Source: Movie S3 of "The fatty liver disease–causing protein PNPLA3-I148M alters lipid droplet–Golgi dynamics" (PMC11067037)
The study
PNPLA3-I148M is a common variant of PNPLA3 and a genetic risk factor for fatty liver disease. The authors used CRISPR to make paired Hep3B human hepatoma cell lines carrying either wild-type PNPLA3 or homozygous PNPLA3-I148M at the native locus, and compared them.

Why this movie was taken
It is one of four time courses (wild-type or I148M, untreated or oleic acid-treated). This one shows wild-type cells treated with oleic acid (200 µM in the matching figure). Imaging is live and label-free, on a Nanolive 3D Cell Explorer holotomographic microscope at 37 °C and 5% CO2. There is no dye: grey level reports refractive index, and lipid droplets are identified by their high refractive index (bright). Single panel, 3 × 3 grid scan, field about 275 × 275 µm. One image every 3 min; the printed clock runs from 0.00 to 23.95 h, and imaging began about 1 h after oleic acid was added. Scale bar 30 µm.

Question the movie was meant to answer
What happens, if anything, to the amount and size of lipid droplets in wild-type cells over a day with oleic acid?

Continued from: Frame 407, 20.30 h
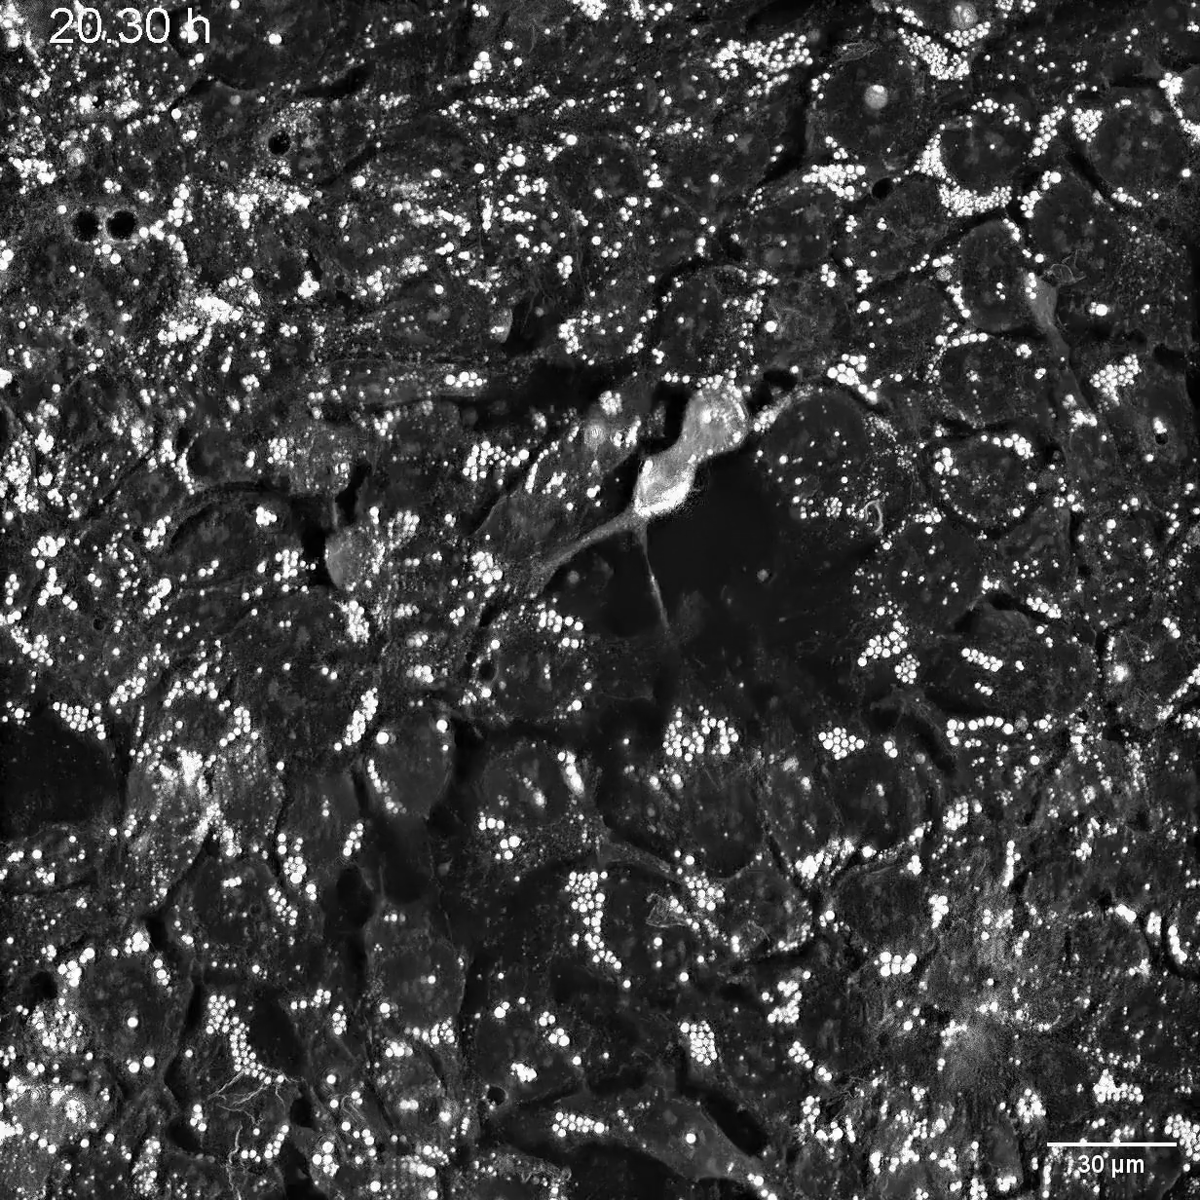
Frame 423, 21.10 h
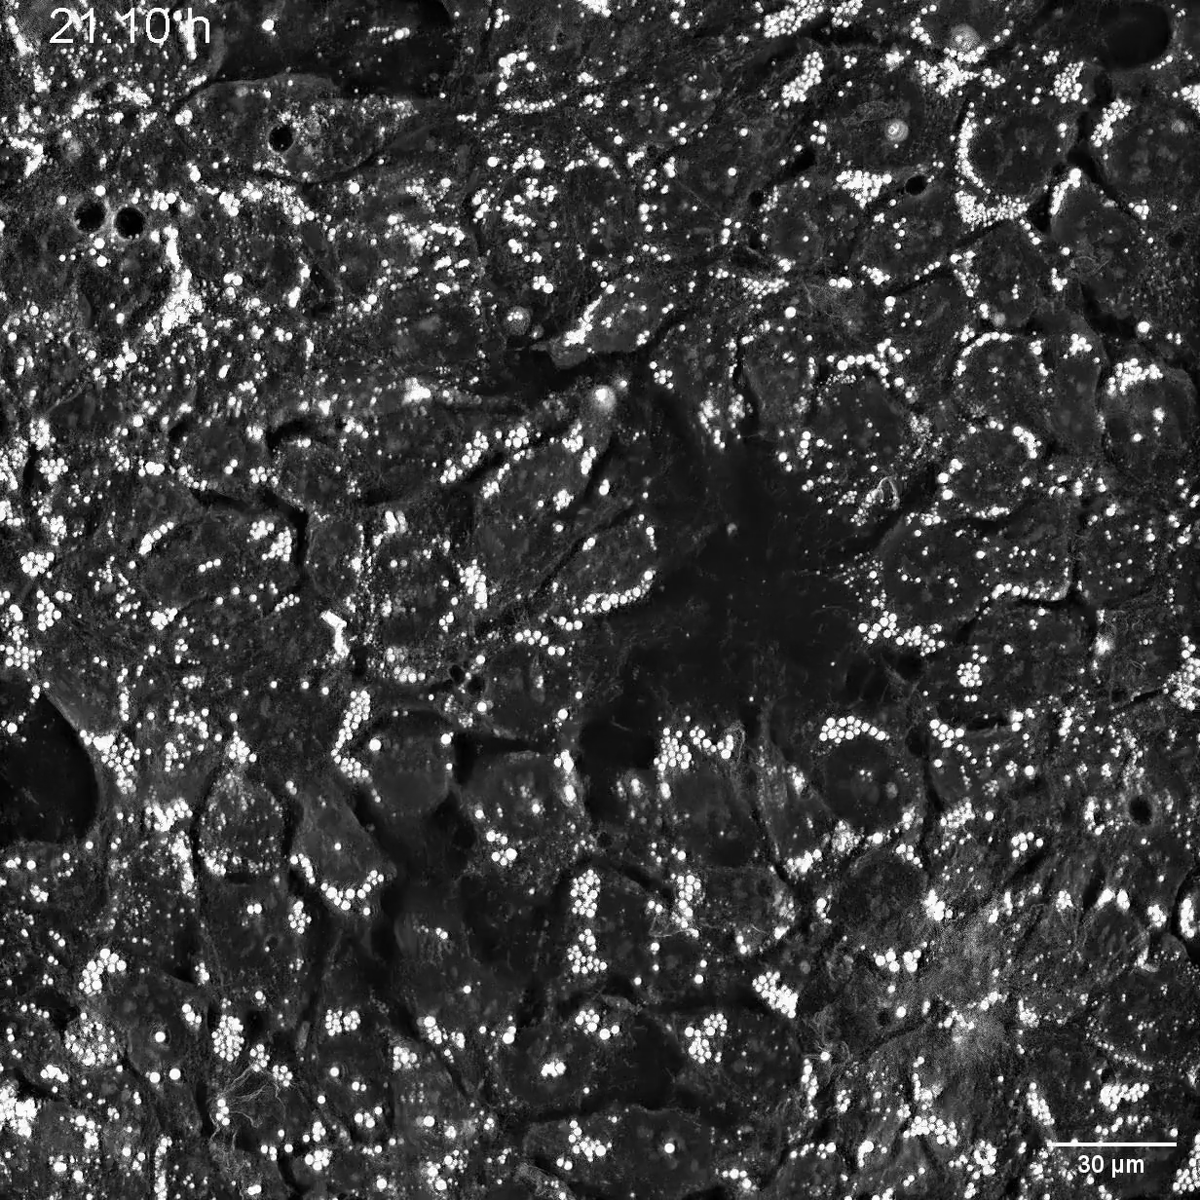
The tethered central cell completed cytokinesis, and its daughters are re-spreading with the inherited triglyceride still in separate droplets. By 20.45 h they had moved well apart, joined by a thin strand nearly 30 µm long. This is probably the intercellular bridge, stretched as each daughter pulled back along its remaining attachments. The strand was thinner at 20.55 h and gone by 20.70 h, which suggests abscission or rupture, though it could have thinned below detection. Both daughters lost density by 20.70 h and were flat by 20.85 h. In the lower daughter, crowded droplets opened into a beaded row along the margin facing the gap, with no obvious fusion.

Low-index, probably thin cytoplasm now covers part of that gap, and the centre-left daughters have flattened too. Elsewhere, the layer has pulled back at the top edge, while the left-margin gap has become rounder and sharper-edged. The droplet total shows no measurable change over this interval, staying near 11.7% of the field; with triglyceride accumulating only slowly by now, that is too short to call a balance.

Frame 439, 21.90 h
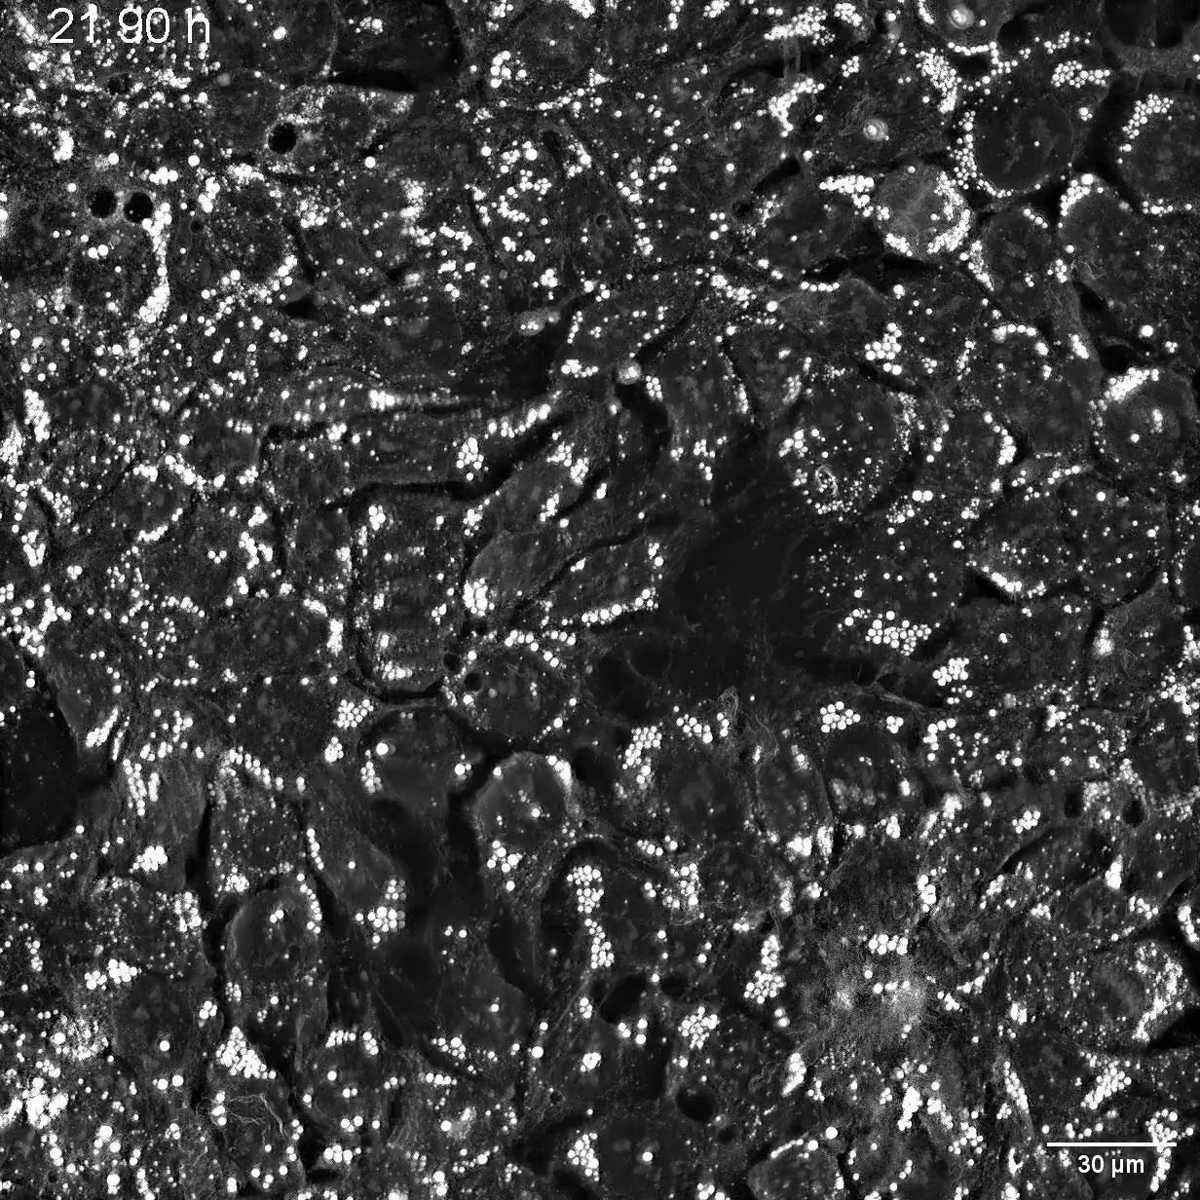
The cells are still remodelling the layer and entering new divisions, and they are still gaining triglyceride: since 21.10 h droplets of 2 µm or more have risen from about 680 to 745 and droplet-covered area from 11.7 to 12.1%, with no clear change in droplet number. At upper right, a flat cell has condensed within about 10 minutes of 21.75 h, and its droplets now crowd the margin around a dense interior. Another at lower right is denser by 21.90 h, with droplets packed along one side. Both are probably entering mitosis, though neither has split. The tight cluster between the upper-right nuclei has loosened into distinct beads, so its packing was reversible crowding rather than fusion.

Cells around the central gap have gradually narrowed it, probably by lamellar spreading, and the left-margin gap has shrunk too. Lower-left cells instead have clearer slits between them, suggesting local retraction. Near the bottom, a large, sharp-edged, low-index vacuole stood out by 21.50 h and is smaller by 21.90 h, possibly from fluid loss or a change of focal plane.

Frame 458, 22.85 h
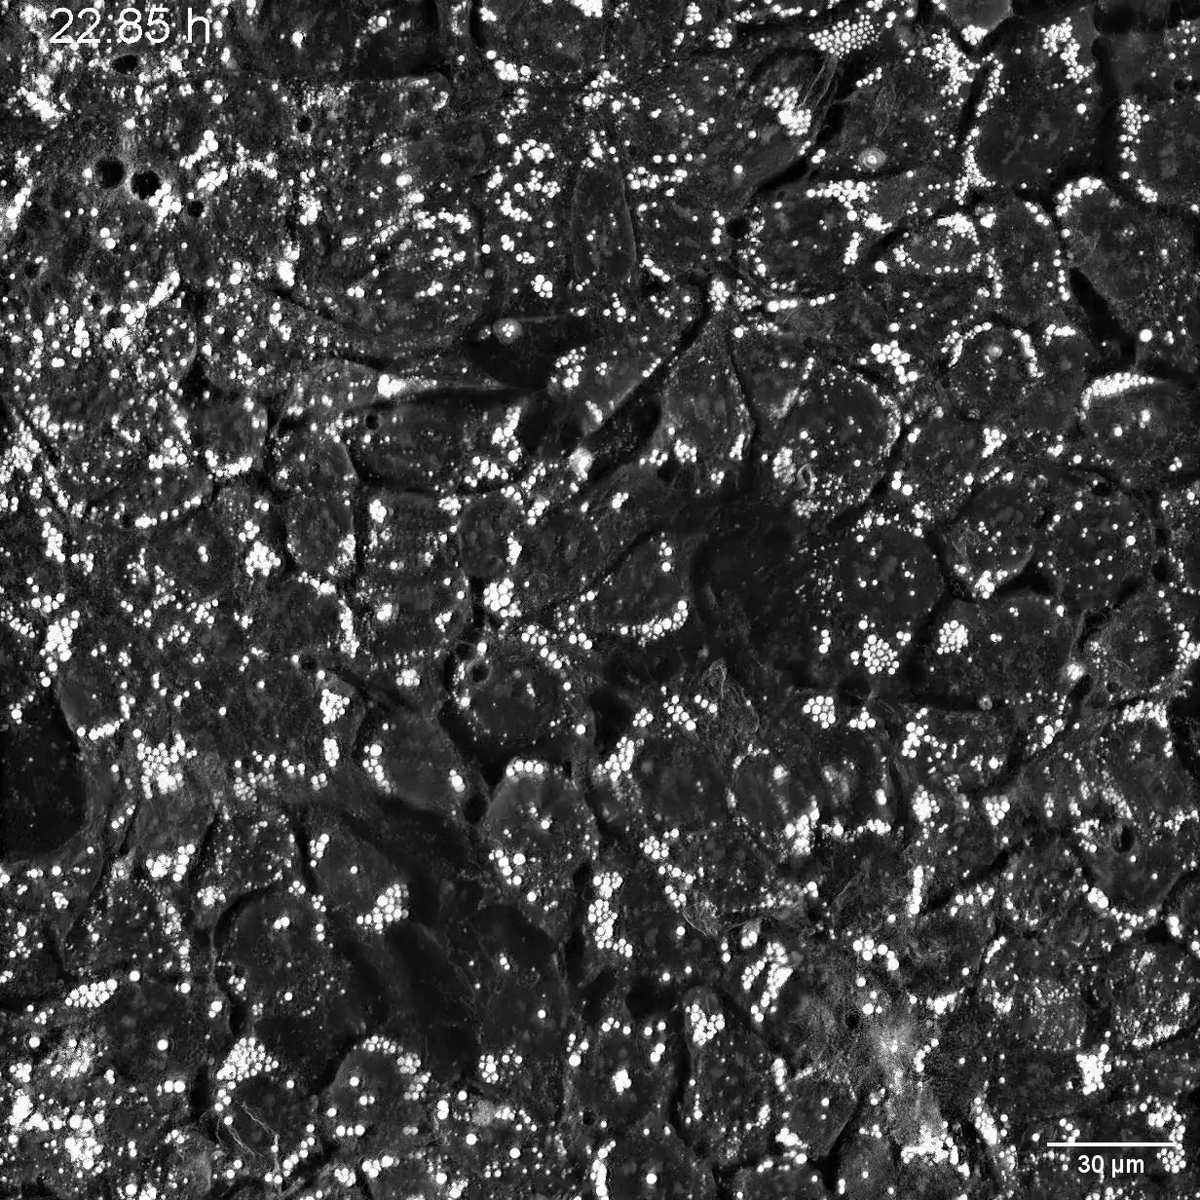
The two cells I suspected of entering mitosis have gone on to divide, one clearly, and their triglyceride is still stored in separate droplets. The upper-right cell stayed round and dense until about 22.20 h, pinched at 22.30 h, was two bodies by 22.40 h, and its daughters had lost density by 22.70 h. Droplets now line the spread cytoplasm there. The lower-right cell stayed dense until 22.40 h, elongated at 22.50 h, then two granular, droplet-bearing bodies lay side by side at 22.60–22.70 h and flattened by 22.85 h. Division fits best, although I can't resolve the cleavage.

Cytoplasm has advanced into the central gap from several sides, probably by lamellar spreading. Just right of it, a droplet row loosened, then drew into a rosette of distinct beads, so close packing again caused no obvious fusion. Near the upper right, cells pulled apart, leaving probable retraction fibres. The bottom vacuole is no longer visible.

Droplets of about 2–2.5 µm remain abundant. Any gain within this hour is within the fluctuation between neighbouring frames, so storage is slow here, but nothing shows it reversing.

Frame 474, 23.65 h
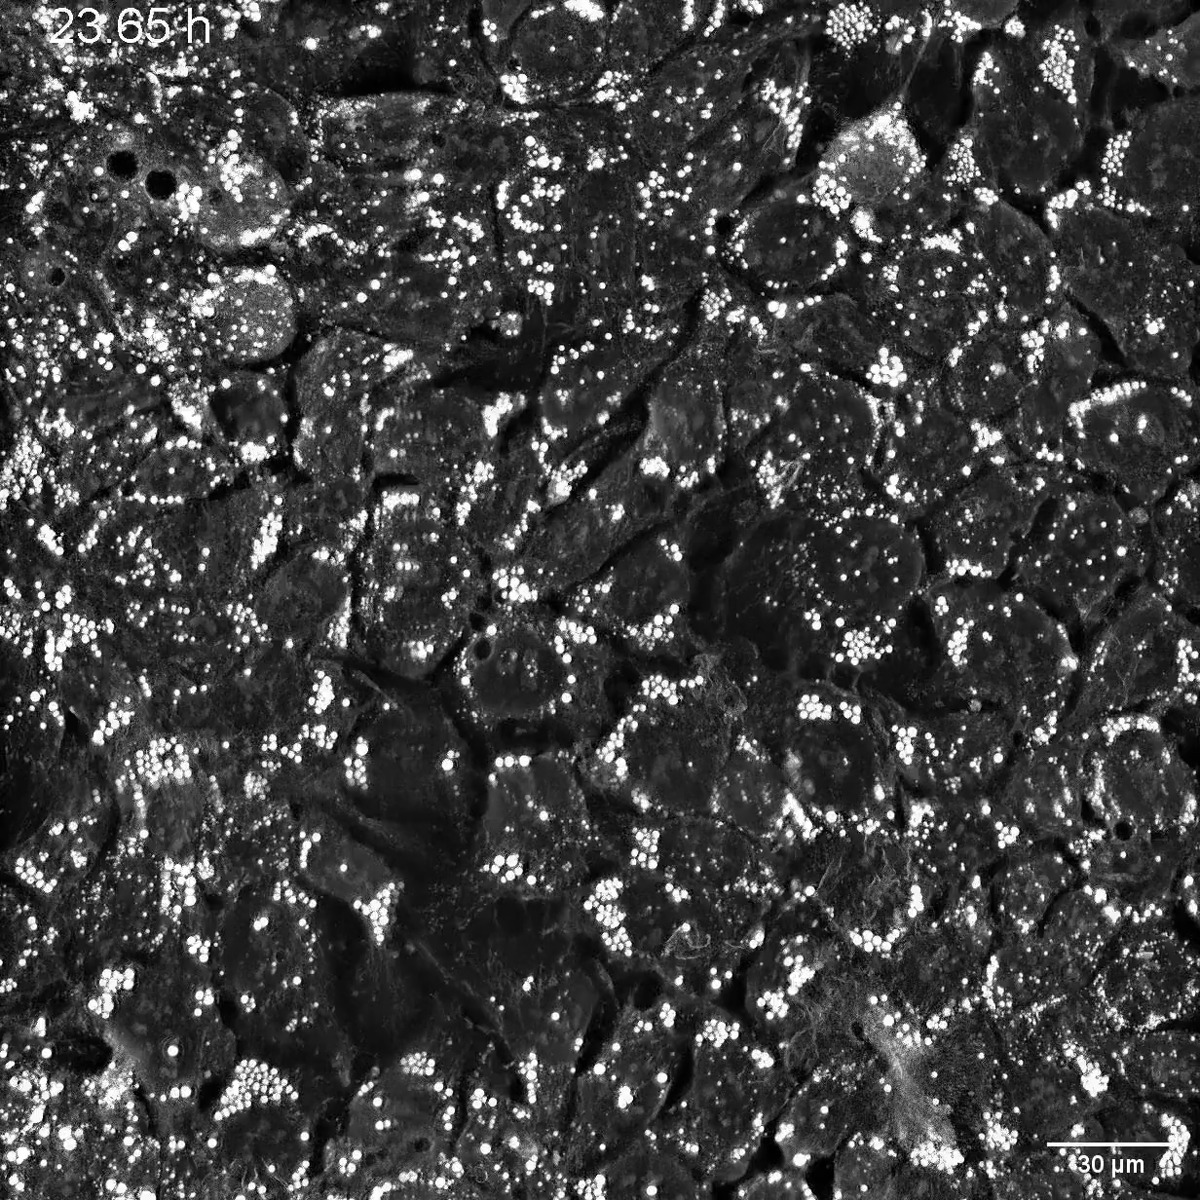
The cells are still entering mitosis near the end of the day, with their triglyceride packed in separate droplets. At upper left, a cell that was flat at 22.85 h was round and dense by 23.00 h and has stayed so for about 40 minutes. Its droplets were scattered at first, then became more concentrated around the margin. At upper right, a cell had condensed by 23.25 h and is now tethered by a thin process across a gap, with droplets crowded at its edges. Both are probably in mitosis, their cortex contracting as adhesions loosen, but neither has split. The cell above the upper-left one is also denser, but less rounded, so mitosis there is less certain.

The left-margin gap was largely covered between 23.10 and 23.25 h, probably by a thin cell spreading, though a focal shift could exaggerate that speed.

Elsewhere, rosettes and rings of droplets about 2–2.5 µm across persist without obvious fusion or net loss. Droplets cover about 12.6% of the field. That is little different from 22.85 h but clearly more than the 11.7% at 20.30 h, so storage has slowed from the early hours without reaching a plateau.

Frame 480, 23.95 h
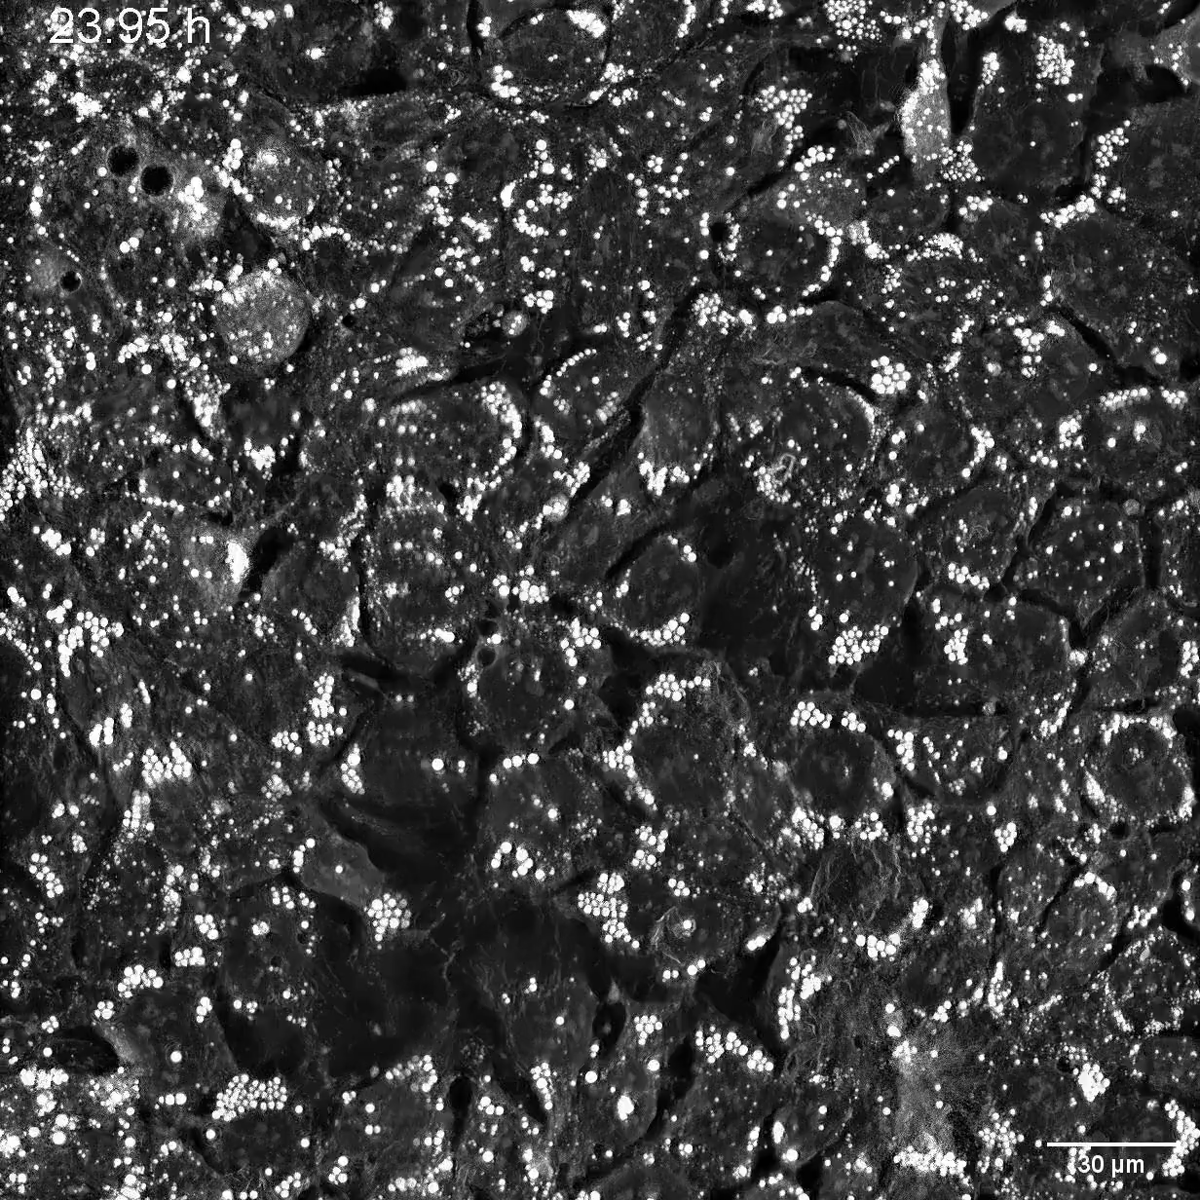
The upper-right tethered cell has completed mitosis, and the day ends with triglyceride still stored in separate droplets. That cell elongated by 23.75 h and was two bodies by 23.80 h. The lower daughter flattened within minutes, spreading its droplets, while its sister is still dense and drawn out along the attachment. The denser upper-left cell I doubted resolved into two droplet-bearing bodies from about 23.75 h, probably a division, though I can't see the cleavage. The round cell below it remains unsplit after nearly an hour. Left of centre, a cell's droplets packed against its margin as a slit opened by 23.80 h, suggesting local retraction or early rounding.

Over the day, these wild-type cells kept storing fat. Droplet number roughly tripled, from about 1,500 to 4,900 in the field, droplets of 2 µm or more went from about 200 to 775, and droplet-covered area rose almost fourfold, from 3.4 to 12.9%. Number rose fastest in the first 6 h; enlargement was modest and came later; the total never turned down for long. Synthesis therefore stayed ahead of lipolysis through repeated divisions, without obvious wholesale fusion. Per-cell loads are not counted, and any PNPLA3 effect requires comparison with the I148M and untreated movies.

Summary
Hep3B cells esterify oleate into triglyceride at the ER and store it in droplets, while lipases release it again; droplet load reflects the difference. At 0.00 h, about 1 h into treatment, droplets were sparse and uneven between cells. Their number doubled by 6 h, from about 1,500 to 3,150 in the field, paused near 3,300 until about 10 h, rose to about 4,300 by 15 h, then climbed slowly to about 4,900. Droplets of 2 µm or more rose more steadily, from about 200 to 775. Clusters formed rings and rows, then dispersed without obvious fusion, so growth was probably mostly local synthesis.

Cells kept dividing throughout. They rounded, often with a plate-like band across a droplet-free middle, split and flattened, often within 1–2 h, and daughters inherited separate droplets (for example 10.20–10.50 h and 19.00–19.45 h). Gaps opened as cells retracted and closed as thin cytoplasm spread.

Division cannot add fat, so the continuing rise of the field's total means synthesis stayed ahead of lipolysis all day, more slowly after about 15 h but with no clear plateau.

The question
In wild-type cells with oleic acid, droplet amount rises throughout the day: droplets cover 3.4% of the field at 0.00 h, 6.2% at 6 h, 10.3% at 15 h and 12.9% at 23.95 h. Most of that is more droplets. Typical size increases only modestly; many droplets reach about 2–2.5 µm beside abundant fine ones, but some that size existed at 0.00 h, and crowding and focus limit the estimate. No sustained depletion is visible. In the companion untreated wild-type movie the same measure stays near 3%, so the rise follows oleate rather than time in culture. In other hepatocyte work oleate likewise increased droplet number and size (PMC10939124). The oleate-treated I148M movie rises somewhat further, from 3.7 to 15.3%, and untreated I148M from 3.7 to 5.1%, but with one field each and no per-cell counts this only hints at a PNPLA3 effect. Segmentation per cell and replicate fields are needed.

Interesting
1. Droplets resist fusion even when tightly packed, including in rounded mitotic cells and the rosettes at 20.30 and 23.95 h. Their phospholipid and protein coats may stabilise them; in other cells phosphatidylcholine synthesis prevents coalescence (PMC10866454). I am fairly confident wholesale fusion is absent, but occasional fusion could be missed. Track droplet volumes at faster intervals and perturb phosphatidylcholine synthesis or perilipins.

2. Mitotic cells clear droplets from their middle and pass them to both daughters (17.85–18.05 h; 19.70–19.90 h). Spindle exclusion could explain this. Sharing can look uneven: a polar cap went largely to one daughter at 10.20–10.25 h, and one sister was more heavily loaded after the splits at 17.70 and 18.15 h. This could contribute to uneven loading between cells. Clearing and inheritance are well supported; the size of the imbalance is not measured. Label tubulin and DNA, then count droplets in both daughters in 3D.

3. A dense cell enclosed a granular body in a vacuole around 6 h. The body pinched and shifted at about 6.6 h, the cavity was lost by about 8.1 h, and the ragged mass left behind smoothed out by 12.65 h, but a compact dense body stood out there again at 13.45 h. Entosis, engulfment or recovery from stress are possible; my confidence in any one is low. Use two-colour cell mixing with death and lysosome markers.

